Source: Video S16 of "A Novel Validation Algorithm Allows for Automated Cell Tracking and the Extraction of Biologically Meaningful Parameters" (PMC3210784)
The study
The authors develop software that finds cells in each image, follows them from frame to frame and checks the resulting paths for errors. Most of the work uses rat pancreatic stem cells; manually corrected tracks serve as reference data.

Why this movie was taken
To try the method on a second cell type. It shows human dermal fibroblasts at passage 7, grown from skin explants in DMEM with 10% serum at 37°C and 5% CO2. The cells are unlabelled and untreated; grey values come from transmitted light, with no fluorescent marker. Single panel. The methods name a 4x phase-contrast objective (1.6 µm per pixel in the raw images), but the contrast mode of this movie is not stated. The culture was followed for more than 10 days; frame interval and scale of this file are not given, and no clock is printed.

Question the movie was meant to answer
How do these fibroblasts behave over days in culture, and can the software follow them?

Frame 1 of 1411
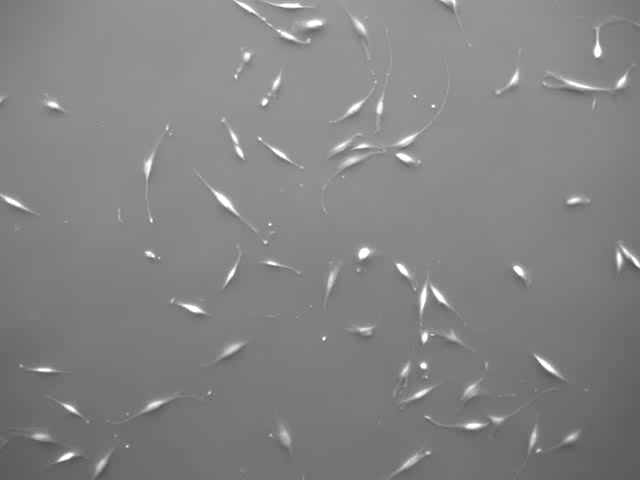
Human dermal fibroblasts normally crawl through the skin's collagen, building and remodelling it. On a culture dish they grip the substrate through integrin adhesions, push the membrane forward by actin polymerisation and haul the rear in with actomyosin, while serum growth factors promote both migration and division. This untreated passage 7 culture asks how far those behaviours carry a population over days: how cells move, divide, meet and perhaps align once space runs out.

At the start, the population is sparse, with roughly sixty cells and wide stretches of free substrate, so few cells are constrained by neighbours. Most are already attached and polarised into spindles, with a thick, bright body around the nucleus and thin processes at one or both ends. Some processes run several body lengths and curve; these are probably tails still anchored behind a cell that has moved on, though one frame cannot show direction. Axes point many ways, with no shared alignment, although a few cells touch end to end or side by side.

A few cells are compact and very bright, meaning thick and weakly spread. They could be entering mitosis, still spreading, or detaching to die; whether they divide, flatten or fragment will tell. The smallest bright specks are probably cell debris.

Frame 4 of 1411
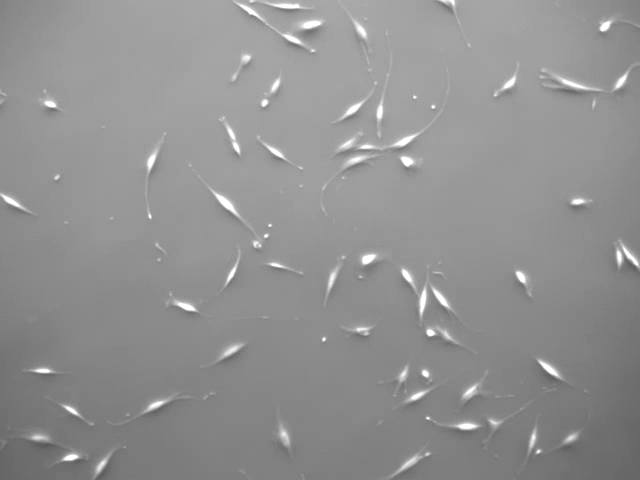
Over this short interval the fibroblasts mostly reshape their ends rather than travel: protrusions are remodelled faster than cell bodies are displaced, as expected when actin-driven extension must be followed by adhesion and contraction. Below the centre, one cell that had two narrow processes on the same side now splays several in different directions, and a nearby cell that meets its neighbour end to end has put out an additional process. These cells are probably testing competing fronts before one dominates.

The clearest displacement is near the upper right corner, where a compact cell's body has moved toward its long curved process, which now looks shorter. That process was therefore not a tail left behind; the cell either pulled itself along a leading process or recoiled toward an anchored end. My earlier tail interpretation does not hold for this cell. The long arc above the central group barely changes, suggesting stable anchorage.

Several compact cells stay bright, one slightly more elongated, and I see no clear division, so their fate remains open.

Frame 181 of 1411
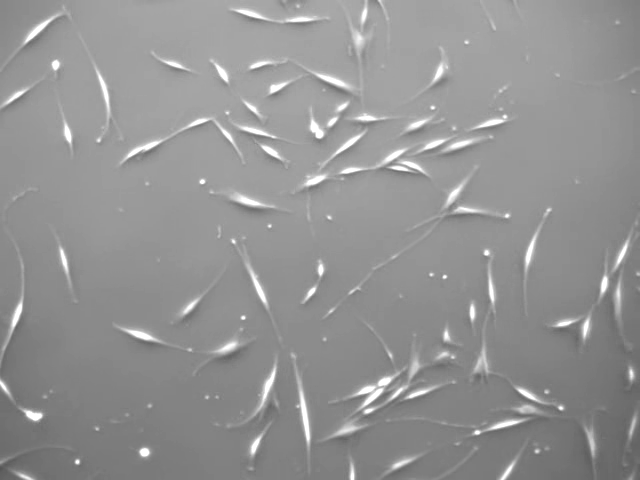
Over this interval the fibroblasts disperse and regroup: most have left their earlier positions, while local chains and bundles have formed. Near the centre, one cell's body crawled up and to the right while its far end stayed put, drawing out a beaded, nearly straight tail several body lengths long. So adhesion at the rear outlasted forward traction, probably because rear adhesions were slow to disassemble. The long arc above the central group has disappeared, so its anchorage was only temporary.

Cell number is up modestly, to about 80, though cells also cross the field edges. Left of the tail, a division is caught in the open: a lone spindle drew in, was a bright sphere at frame 169, two touching lobes at frame 175, and is now two short cells end to end. This is mitosis, in which cells loosen adhesions, round up, split and respread. A similar short pair lies in the upper group.

In that upper group and the lower bundle, neighbours now lie roughly parallel, probably because contact restricts protrusion sideways. Cells elsewhere still point in many directions, so alignment is local and plenty of substrate remains free.

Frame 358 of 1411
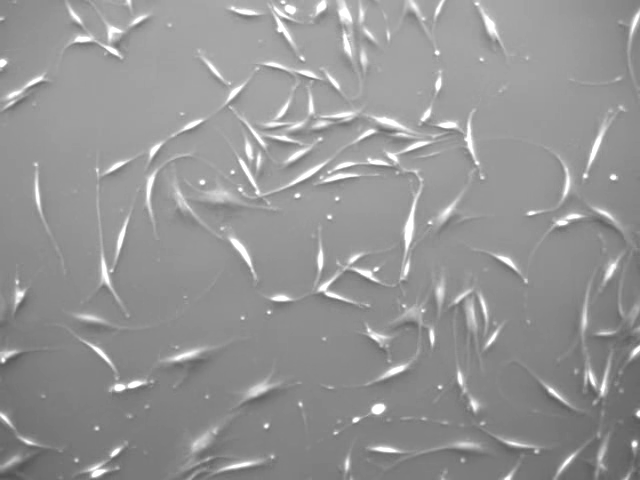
The population is growing by division while it keeps rearranging: I count about 115 to 120 cells, though some crossed the edges. At the right, one arm of the former branched pair rounded up at frame 208 and was two separate bodies by frame 214, which then crawled apart. At lower left, a spindle was a sphere at frame 352 and a doublet three frames later, and its halves are now separating. Mitotic rounding is therefore brief beside the slow rearrangement of the culture. The single bright body at the lower centre was a spindle until frame 355 and then contracted abruptly, leaving a beaded process; it could be mitotic or dying.

The central long tail broke into beads and vanished, so its rear attachment finally failed or the strand was severed. Another thin strand near the lower bundle stayed in place and became beaded while cells moved away, probably leftover membrane.

The lower bundle loosened and reoriented from oblique to near vertical, whereas the upper group became denser and formed end-to-end chains. Alignment is therefore local and reversible. More cells look broad and dim, meaning flatter; whether this is temporary spreading or early senescence is unclear.

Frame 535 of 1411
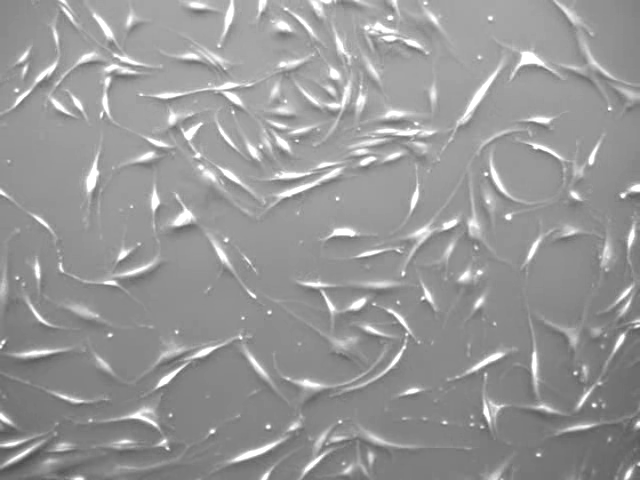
Division is now packing cells into neighbourhoods that already exist, so density rises unevenly: I count about 155 to 165 cells, yet open substrate remains just below the upper group. Along that group's lower edge, bright rounded bodies appeared and were followed by several short, parallel spindles, most simply mitotic daughters respreading between aligned neighbours. This band has kept its orientation while gaining cells, so crowding probably stabilises alignment that was easily lost when cells were sparse. The vertical lower bundle, by contrast, has dispersed.

The earlier rounded doublet at lower left gave way to separate elongated cells, completing that division. The single bright body at lower centre proved mitotic: it stretched along its beaded process, pinched into two lobes by frame 367 and left two cells. The beaded strand beside it outlasted the cells, strengthening the leftover-membrane interpretation.

On the right, a spindle crawled on round a wide arc to its opposite side, trailing a long curved process behind it, so cell and process together trace a ring. A second spindle later moved onto the upper part of that arc, so a trailing process, or the track it marks, may guide another cell.

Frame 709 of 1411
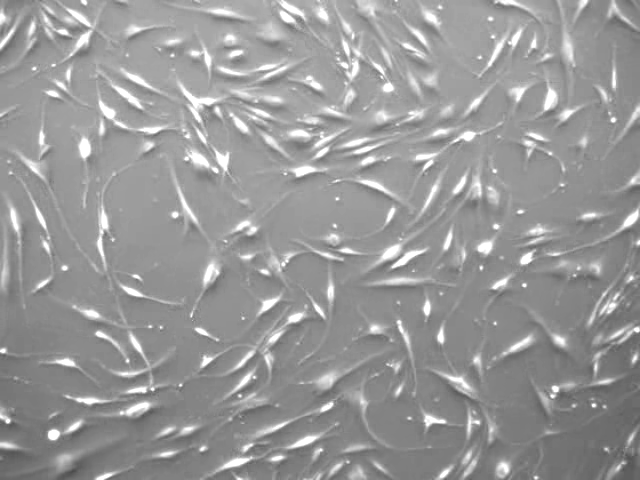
Proliferation and migration together are now closing the free space: I count about 200 cells, and the open patch below the upper group has shrunk to an oval bordered by curved spindles. Cells at that group's lower tip crawled out into it, one keeping a long process back toward the aligned band. This cell became compact and two-lobed, but its lobes have stayed joined for over 40 frames. Lone cells divide faster: at left, a spindle rounded near frame 583 and was two bodies by frame 595. Contraction or blebbing therefore fits the lobed cell better than division.

A second aligned domain has emerged along the lower part of the culture, where many spindles share an oblique axis, so order is arising separately in crowded neighbourhoods. Motility remains uneven: the long horizontal cell near the centre hardly moved while its neighbours changed around it.

The ring on the right has thinned to a partial beaded arc, probably residue left behind. At lower left, a spindle pulled in abruptly near frame 592 to a very bright sphere, which has since shifted about without dividing or respreading. It is weakly attached; arrest, injury or delayed respreading could explain it better than ordinary mitosis.

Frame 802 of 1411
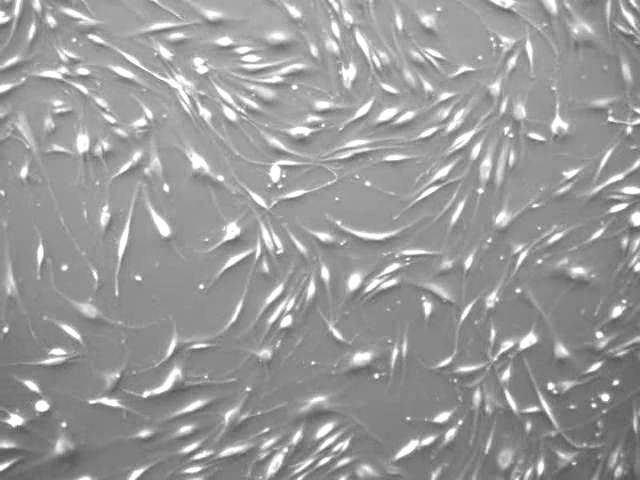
Local alignment is becoming a connected tissue-like flow of orientation: the upper spindles now form a continuous curved sheet that descends from the upper left, bends around the open oval and climbs on the right. Contact guidance between neighbours probably links these domains. Where directions conflict, at lower right, several spindles meet in a star-like junction, since parallel packing cannot be satisfied from all sides.

Division continues to feed this packing. At lower right, very bright compact cells were followed by short parallel spindles, consistent with mitosis and respreading. I count about 230 to 250 cells, yet open substrate at centre left persists because the long chain there broke up; cells are not simply spreading evenly.

The nearly immobile horizontal cell broadened and bent into an arc, so its stasis was temporary, whereas the compact cell beneath it barely moved. The bright sphere at lower left stuck to a passing spindle, was carried along and then released, so its grip on the substrate is weak; it has neither divided nor broken up.

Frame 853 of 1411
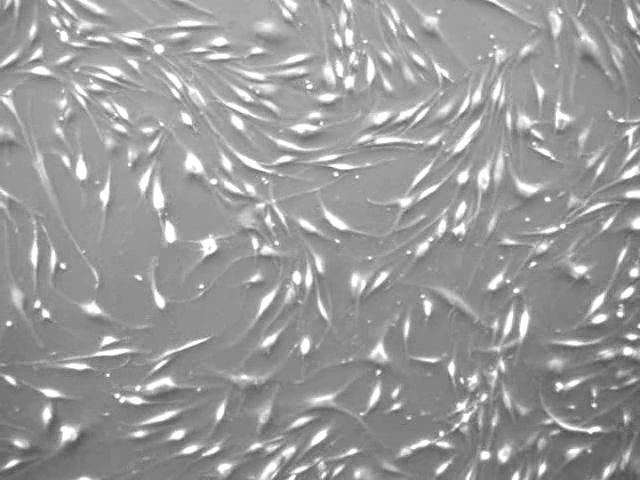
Where spindles converge, the fibroblasts resolve their conflict by reshaping and rearranging, and perhaps partly by losing cells. At the lower-right star, the bright compact cell at one arm elongated without an obvious division and settled beside a spindle that was already nearby. Parallel pairs can therefore form by alignment alone, which weakens my use of such pairs as evidence of mitosis. Just below, several cells rounded up, then gave way to clusters of small, bright, irregular pieces. Death, blebbing or retracting processes could all produce this; respreading cells would argue against death.

The curved sheet kept its orientation while more spindles narrowed the open oval. At centre left, two cells joined end to end and later separated, one moving into free substrate. This resembles contact inhibition of locomotion, in which touching cells withdraw their fronts and repolarise, but one encounter cannot prove it.

The bright sphere at lower left was alive: from about frame 808 it elongated in place, put out a process toward a neighbour and is now a short spindle. A fibroblast can therefore stay rounded for some 200 frames and respread without dividing.

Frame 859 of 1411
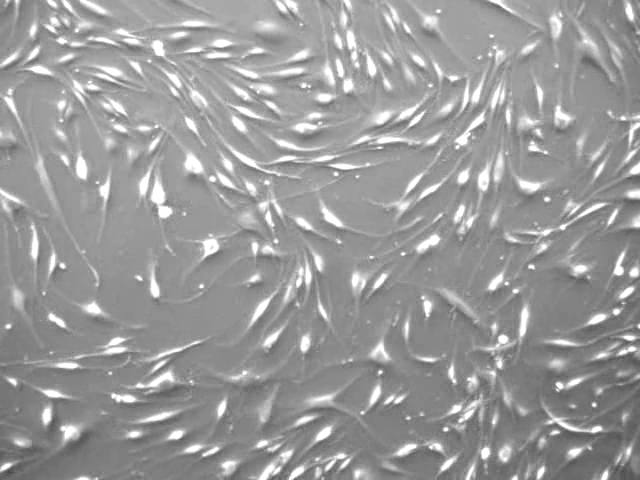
Several fibroblasts are now letting go of their elongated form and rounding up, while the aligned sheet around them barely changes. Above the lower-right star, one of two parallel spindles shortened, became pear-shaped and is now a bright sphere, as expected for mitotic rounding, when adhesions are dismantled and cortical tension rises; its neighbour stayed extended. At centre left, a cell's body drew up against its neighbour, leaving a thin process behind, with small bright bodies beside it. That could be premitotic rounding or retraction with blebbing. In the upper-left sheet, a round cell became two-lobed, probably cytokinesis.

A bright doublet below the sheet's right arm arose differently: one cell rounded and came to lie against a separate neighbour. Doublets alone are therefore not proof of division, which weakens some of my earlier calls.

At the star, some irregular pieces have given way to short spindles, suggesting partial respreading rather than wholesale death, though specks remain.

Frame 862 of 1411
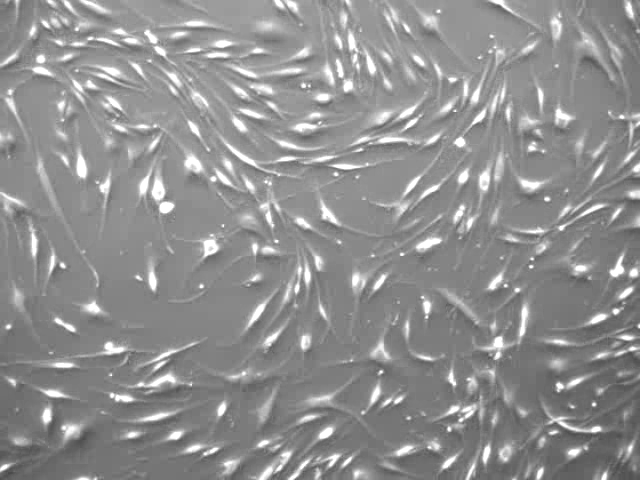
Several fibroblasts are passing through mitosis, and different cells show its successive steps. In the upper-left sheet, the two-lobed cell has become two separate bodies, lengthening in line with their neighbours, which strengthens the cytokinesis reading. Daughters that respread between aligned cells probably inherit that axis, so division adds cells without breaking the pattern.

At centre left, the retracting cell is now a smooth, compact ovoid and the small bodies beside it are gone, favouring premitotic rounding over sustained blebbing; its thin process remains anchored. On the sheet's right arm, an irregular cell has contracted into a sphere, and another sphere has appeared at the sheet's far left edge. Above the star, the sphere has elongated and become lobed, possibly dividing, though a process crosses it and hides any furrow.

The doublet below the right arm has lost its clear notch and reads as one elongated body. Its two cells are probably pressed together or respreading, so it still cannot count as a division. The surrounding sheet barely moved.

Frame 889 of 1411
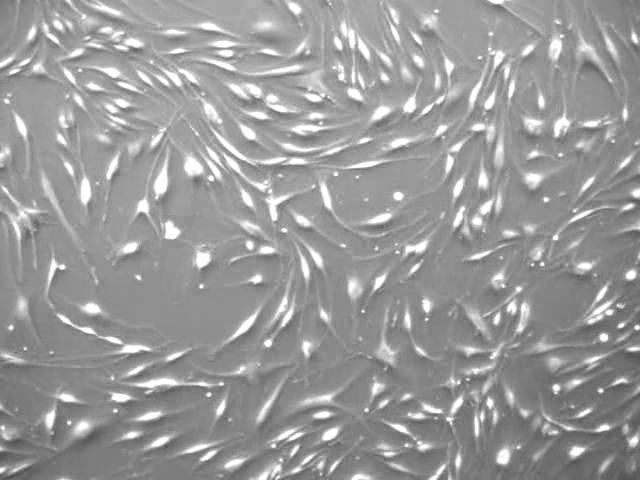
Mitosis and migration are both reshaping the fibroblast pattern, and new daughters join neighbouring alignment quickly. At the lower-right star, the lobed sphere was soon replaced by two spindles that settled parallel to the adjacent upright cell, supporting the division call. On the sheet's right arm, the sphere of the previous interval lengthened and was two bodies in line with the sheet by frame 877, a complete division. Just below it, another elongated cell rounded up but stayed single, while a neighbour already lying beneath it became compact and then probably split, so two touching bodies there need not be sisters. Rounding and separation are fast compared with the surrounding sheet, which keeps its orientation.

At centre left, the compact ovoid stayed single for much of the interval, then turned irregular and shifted toward the cell below. My premitotic reading is therefore weakened; retraction followed by migration, perhaps along its anchored process, fits better.

Along the lower border of that open area, short cells elongated and linked end to end into a curved chain, probably guided by contact with one another. A spindle in the upper oval has also drawn in to a sphere; mitosis or detachment remains possible.

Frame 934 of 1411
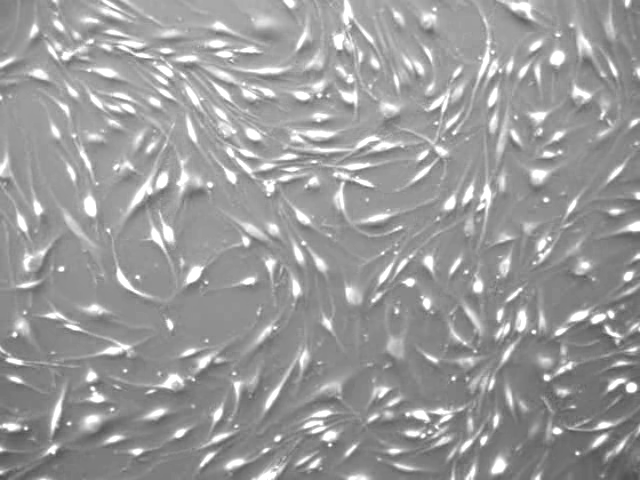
Fibroblasts are now bridging open substrate by extending processes and crawling, while existing links break. In the centre-left clearing, a short horizontal cell turned upright, then stretched into a curved spindle; a compact neighbour became bipolar, and their leading processes now meet in an arc. Such long extensions need firm integrin anchorage at the ends, and the meeting was probably contact-guided. Along the clearing's lower border, the end-to-end chain thinned, broke and reoriented into oblique spindles, so those contacts do not bind cells permanently.

The irregular cell here moved up into its neighbours, formed a bright, lobed cluster and was followed by elongated spindles. That supports motility, but crowding means a division inside the cluster cannot be excluded.

The sphere in the upper oval probably divided: it became two-lobed at frame 892, stretched out, and by frame 910 was two spindles joined by a thin bridge. The bridge gave way and they crawled toward opposite ends of the oval, so this gap is being filled partly from within. At its right edge, differently oriented processes now cross at a new junction. Near the upper right, an elongated cell gradually rounded up, possibly entering mitosis.

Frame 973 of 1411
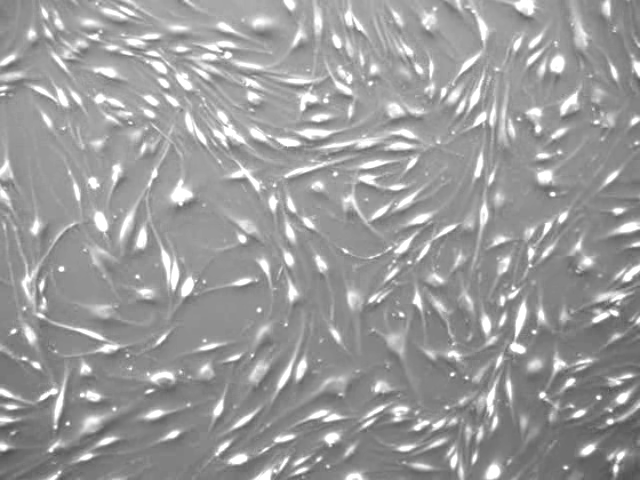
Migration is now carrying the aligned sheet into its last gaps. Inside the upper oval, several spindles have moved in and lie roughly parallel to the border cells, while the bright body at the crossing on its right edge has gone, leaving faint processes. New arrivals probably take their axis from existing neighbours.

In the centre-left clearing, the bridge was temporary. The curved spindle lost its arc, and broad, dim cells now lie nearby, while an upright cell crawled steadily down until its body lay beside the compact one. A branched cell above them contracted into a bright, compact body; it has not divided, so retraction and premitotic rounding both remain possible.

The round cell near the upper right stayed spherical throughout, weakening my mitosis suggestion because likely divisions elsewhere were faster; arrest or dying is possible. At lower right, another sphere soon elongated and gave way to spindles, probably a division, though crowding hides the daughters.

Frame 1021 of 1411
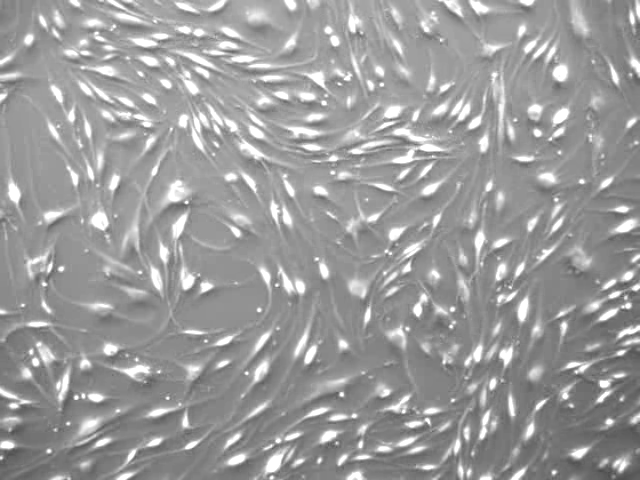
Fibroblasts now migrate along their neighbours, keeping the pattern while individuals exchange places. In the centre-left clearing, the upright cell that had crawled down reversed toward the bright compact cell above, while another spindle apparently slid down alongside: parallel contact guides the axis but need not fix direction. A horizontal cell also crawled toward this group, leaving a thin process anchored behind it. The compact cell above became irregular and dimmer without visible daughters, weakening premitotic rounding; retraction, partial respreading or decline remains possible.

At lower right, a branched cell drew in its arms, rounded brightly, elongated, and was followed by small bodies and oblique spindles matching the surrounding stream, probably division. Farther left, another spindle rounded and became lobed; its outcome is unresolved.

The upper sheet kept its curve, while several spindles now converge in a star at lower left, another site of conflicting axes. The upper-right sphere remains undivided, further favouring arrest or death.

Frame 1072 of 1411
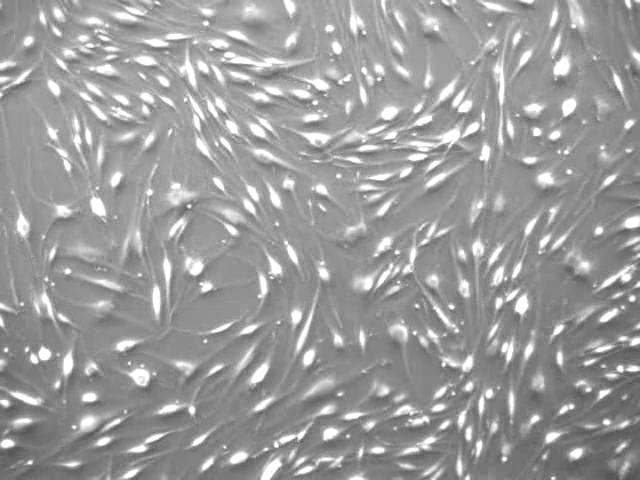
Fibroblasts keep sliding along shared tracks, but the junctions where their axes clash are short-lived. In the centre-left clearing, two upright spindles crawled down side by side toward the lower point where their processes still meet, so the earlier upward move was not lasting. This fits anchored processes guiding traction along one axis in either direction. At far left, an irregular cell also moved down along neighbouring processes and now appears as narrow parallel strands. Nearby, broad dim cells stretched into oblique bands, showing that flattened cells can still polarise.

The lower-left star came apart: a cell there contracted amid bright beads, then stayed a bright sphere without visible daughters, favouring death or detachment over mitosis. Two other cells, one beside the upright spindles and one near the star, became compact and lobed without dividing, so rounding increasingly looks like retraction or stress as well as mitosis.

The upper sheet kept its curve, although one spindle now stands across it. The long-lived upper-right sphere has become irregular, so late respreading or death remains open.

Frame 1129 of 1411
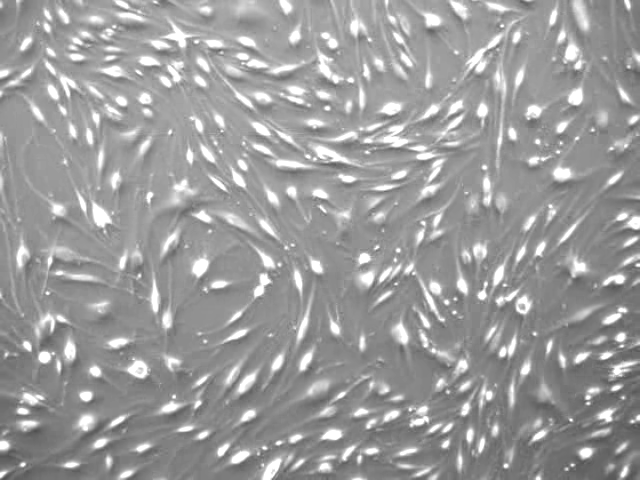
The aligned sheet keeps its overall curve while its members change shape within it. At its trough, a cell with splayed processes drew in to an ovoid, then stretched out along the descending arm. Just beside it a cell briefly became a cluster of small bright lobes, and short spindles soon occupied the site. That is probably blebbing, which can accompany cytokinesis or shape recovery, though crowding hides whether daughters formed.

The spindle standing across the sheet shifted up and became star-shaped, probably because it pulls on several adhesions where neighbours' axes clash.

In the centre-left clearing, one upright spindle slid down past its nearly stationary partner, so cells on a shared track can move independently. An irregular cell there became a horizontal spindle while its compact neighbour stayed bright, so its partial retraction was reversible.

The long-lived sphere near the upper right became angular with short processes, contracted again after frame 1099 into an elongated, lobed mass, and is now two unequal bodies still touching. It was not simply dead; delayed division is likely, though blebbing could look similar. Near the right edge of the sheet, two small spheres gave way to scattered beads, favouring death. The lower-left sphere persists undivided, which arrest, detachment or death could each explain.

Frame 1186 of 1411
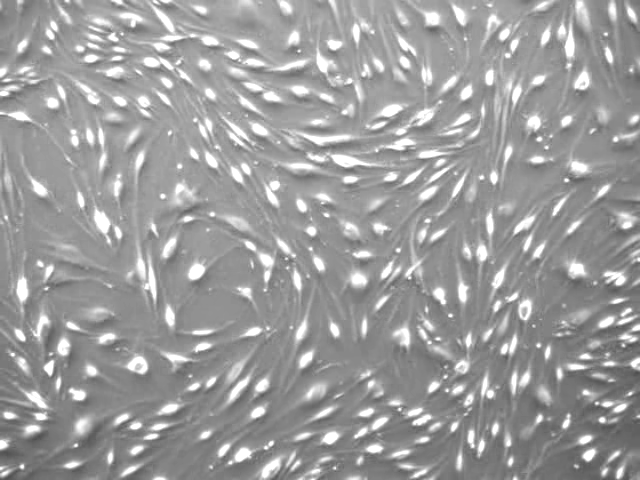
Fibroblasts around the centre-left clearing are turning to match neighbours while the population keeps dividing, so alignment improves locally without much net migration. An irregular cell whose processes ran sideways drew up beside the upright spindle and lengthened parallel to it, probably by pulling along that neighbour's flank. Along the clearing's lower border, an oblique spindle swung horizontal and stretched out, whereas a short cell above it crawled right and put out several processes, trading one axis for competing fronts. The compact bright cell there hardly moved.

On the clearing's right border a rounded cell split in two, and at least two other brief spheres, one of them at lower left, did the same. Near the upper right, the two unequal bodies parted; the smaller spread a fan of processes and crawled off as a spindle, so delayed division now fits that long-rounded cell best. In the upper-left sheet, the star-shaped cell gave way to an oblique spindle, so that conflict of axes was also temporary.

At lower left, two long-lasting spheres became angular or lobed late on. This weakens the case that the persistent sphere there was dead or detached; partial respreading is possible, though neither has polarised. Nearby, a cell with a dark centre stayed almost fixed, possibly vacuolated or stressed.

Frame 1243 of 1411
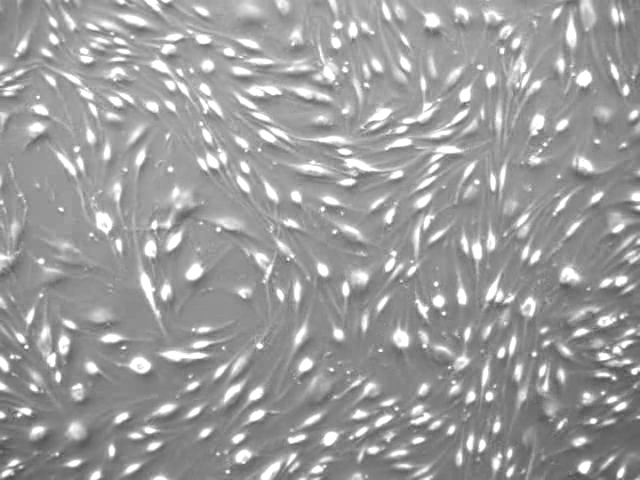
Fibroblasts in the centre-left clearing are sliding past one another on a shared axis, so alignment permits opposing traffic. The cell that had just lined up with the upright spindle lengthened downward and sent a long process to the clearing's lower border. Two neighbours meanwhile crept up and shortened into compact ovals. Each cell probably pulls on its own anchored process, with neighbours setting the axis but not the direction.

Along that lower border, a triangular cell drew in its side processes and stretched into a horizontal spindle, parallel to two above it. Alignment is not universal: at far left, an upright spindle contracted, became irregular and shifted to the field edge.

At lower left, the smaller of the two angular or lobed bodies became a granular ball, so decline now fits better than my suggested respreading; the larger remains unpolarised. The dark-centred cell there stayed put, and a second dark centre appeared in a bright cell above the clearing, consistent with vacuoles or stress. The upper sheet kept its curve.

